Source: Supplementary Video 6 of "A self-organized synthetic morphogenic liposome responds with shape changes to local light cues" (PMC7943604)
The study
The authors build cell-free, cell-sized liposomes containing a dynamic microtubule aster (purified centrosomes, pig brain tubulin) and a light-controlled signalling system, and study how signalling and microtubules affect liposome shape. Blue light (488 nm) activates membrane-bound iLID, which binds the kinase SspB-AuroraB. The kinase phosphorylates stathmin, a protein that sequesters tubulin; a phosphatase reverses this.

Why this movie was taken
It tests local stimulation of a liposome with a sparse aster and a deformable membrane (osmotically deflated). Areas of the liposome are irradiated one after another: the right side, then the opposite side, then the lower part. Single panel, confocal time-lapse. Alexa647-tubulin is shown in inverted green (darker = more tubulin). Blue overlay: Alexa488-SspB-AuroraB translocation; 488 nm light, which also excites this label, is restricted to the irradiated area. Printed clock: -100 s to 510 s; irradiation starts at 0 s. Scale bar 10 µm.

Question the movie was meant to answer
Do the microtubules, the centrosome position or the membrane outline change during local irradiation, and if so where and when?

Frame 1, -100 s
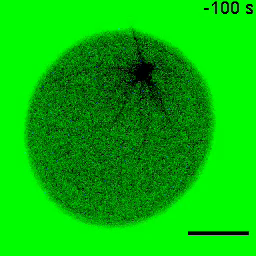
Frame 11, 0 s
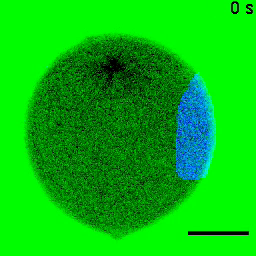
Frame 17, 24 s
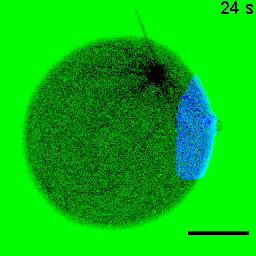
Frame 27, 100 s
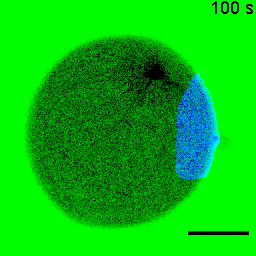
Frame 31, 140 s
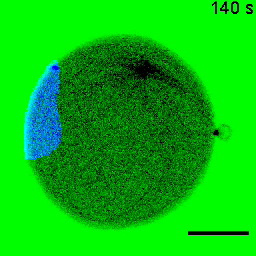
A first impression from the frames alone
The far, unlit pole starts to move before the centrosome does. Seen: between 0 and 4 s the sharp cusp at the far pole shifts along the membrane by roughly 2 µm (estimated by eye from the contact sheets). The centrosome is almost still over those 4 s, then sets off in the same rotational sense. Between -10 and 0 s the cusp hardly moves sideways. Inference: if local tubulin release at the lit flank pulled or pushed the aster, the centrosome or its nearest rays should lead. A leading far pole suggests the journey began when a long microtubule or bundle braced at the unlit pole slipped, buckled or lost its support. The centrosome would then have followed by stored elastic stress or by rotation of the liposome. The only light-timed change in the movie would then begin on the side away from the light.

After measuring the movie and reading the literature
Far tip's head start likely reflects scan timing
In one artificial cell, a pointed bulge at the bottom seems to move one frame before the microtubule centre at the top, but the microscope probably records the bottom seconds after the top, which would make a shared turn look like a head start.

The liposome has an aster near its top, a thin tube above it and a bulge at the opposite, lower pole. Tracking confirms what the reader saw, in one event. Between the frames stamped 0 and 4 s the cusp moves 6.7 degrees clockwise, about 1.7 µm, while the centrosome stays within one degree. The centrosome then turns at about 2 degrees per second until 20 s.

The causal reading fails its first test, timing. The Methods describe 1000 Hz scanning, eight-fold line accumulation and sequential channels. For 256 rows I infer about 4.1 s per frame, or about 2 s on another reading. The lower cusp would be recorded up to 2.7 s after the centrosome, and a simultaneous turn would look like a 5-6 degree lead; 7.4 is seen. Row-time correction moves the cusp onset from about 0 s to 2.8-4.0 s, against about 5 s for centrosome and tube.

I tested the delay independently. In Video 5 left, the liposome jumps sideways. Its bottom first appears to move 8.0 px and its top 4.5; the top catches up in the next two frames. This shear is the largest of 56 frames and fits a top-to-bottom scan filling the 4 s interval. It is one of one fast shift; the main movie and two other panels move too little or are too misshapen to tell.

Several measurements go against this reading. A 1-2 s lead remains after correction. The lead vanishes by 20 s, while the centrosome still moves. During the slower anticlockwise turn before light, the cusp trailed by a few degrees, whereas scan delay predicts a slight lead. Pole and centrosome are therefore coupled but not rigidly locked, and the blunt bulge is hard to locate. Scan delay is the likely main source, not the proven whole.

The pole is also no independent starter: it turned with the aster for a minute before light and its cusp was growing before light. No ray toward the cusp stands out before or at light onset. The tube fades and the centrosome dims at 0-4 s, so tilt through the focal plane may contribute.

Slip, buckling and light as the cause are all untested: there is no sham onset, cut or volume imaging. None of three other movies shows the sequence, though none is a matched test. In the published local-light control without stathmin the centrosome also moves. The paper plots this motion in Fig. 6j and 6l without describing a lead. Repeating with the scan direction reversed would settle it: a scan delay should then make the centrosome appear to lead.

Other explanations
(1) A real mechanical lead: a far-braced microtubule slips or buckles; about 12%. For: the cusp sharpens before the turn and rounds off after; a 1-2 s residual; the cusp trailed before light, so some elastic play exists. Against: no ray aimed at the cusp at -30 to 0 s (0.9 SD or less); stronger rays point about 15-30 deg aside, with a weak 2.0 SD at 4 s. A dim or out-of-plane filament could be missed. Decisive tests (reversed scan, laser cut, sham onsets) cannot be run here. (2) Focal section: a tilt changes which part of the bulge is cut; about 13%. For: the tube fades and the centrosome peak dims from 253 to 243-245 at 0-4 s, recovering to 252 by 12 s. Against: the cusp shift continues smoothly into the later turn. (3) Local growth at the lit flank starts the turn, far pole passive; about 5% as an explanation of the order. One event, motion toward the light; cause untested. (4) Chance reorientation at light onset: concerns why the turn happened and can coexist with scan delay. The aster drifted up to 0.56 deg/s before light and the stathmin-free control centrosome also shifts, even away from the lit side (Suppl. Fig. 8d-e); yet the 2 deg/s run is the only sustained one of that speed here, so light timing is neither proved nor excluded.

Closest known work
Nearest opened: PMC7943604, the source: same event plotted, no far-pole lead claimed. PMC8192003 (opened): raster scanning distorts moving objects because points are taken in sequence; same principle, in eye imaging. PMC10911390 (opened): asters in fly explants positioned by microtubule pushing, with buckling and slip near boundaries; different system, no antipodal lead. PMC7348834 (abstract opening only): review of centrosome shifting. What is left as new: nothing established; only an unproved 1-2 s residual. Searches found no report of a far-pole lead.

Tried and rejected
Two flawed cusp trackers were dropped: maximum radius only and one caught by the image border; corrected in a check. A lag search gave cusp leads of about 1.5-7 s with rms of about 3-12 deg, window-dependent, so not used as proof. The shear test was null or uninformative in the main movie, Video 5 right and Video 4: the objects barely translate or are misshapen. No bundle to the cusp was found, though the same profile detects other rays at 3-4 SD. Fast centrosome jumps after about 250 s are mostly tracking failures as the aster dims.

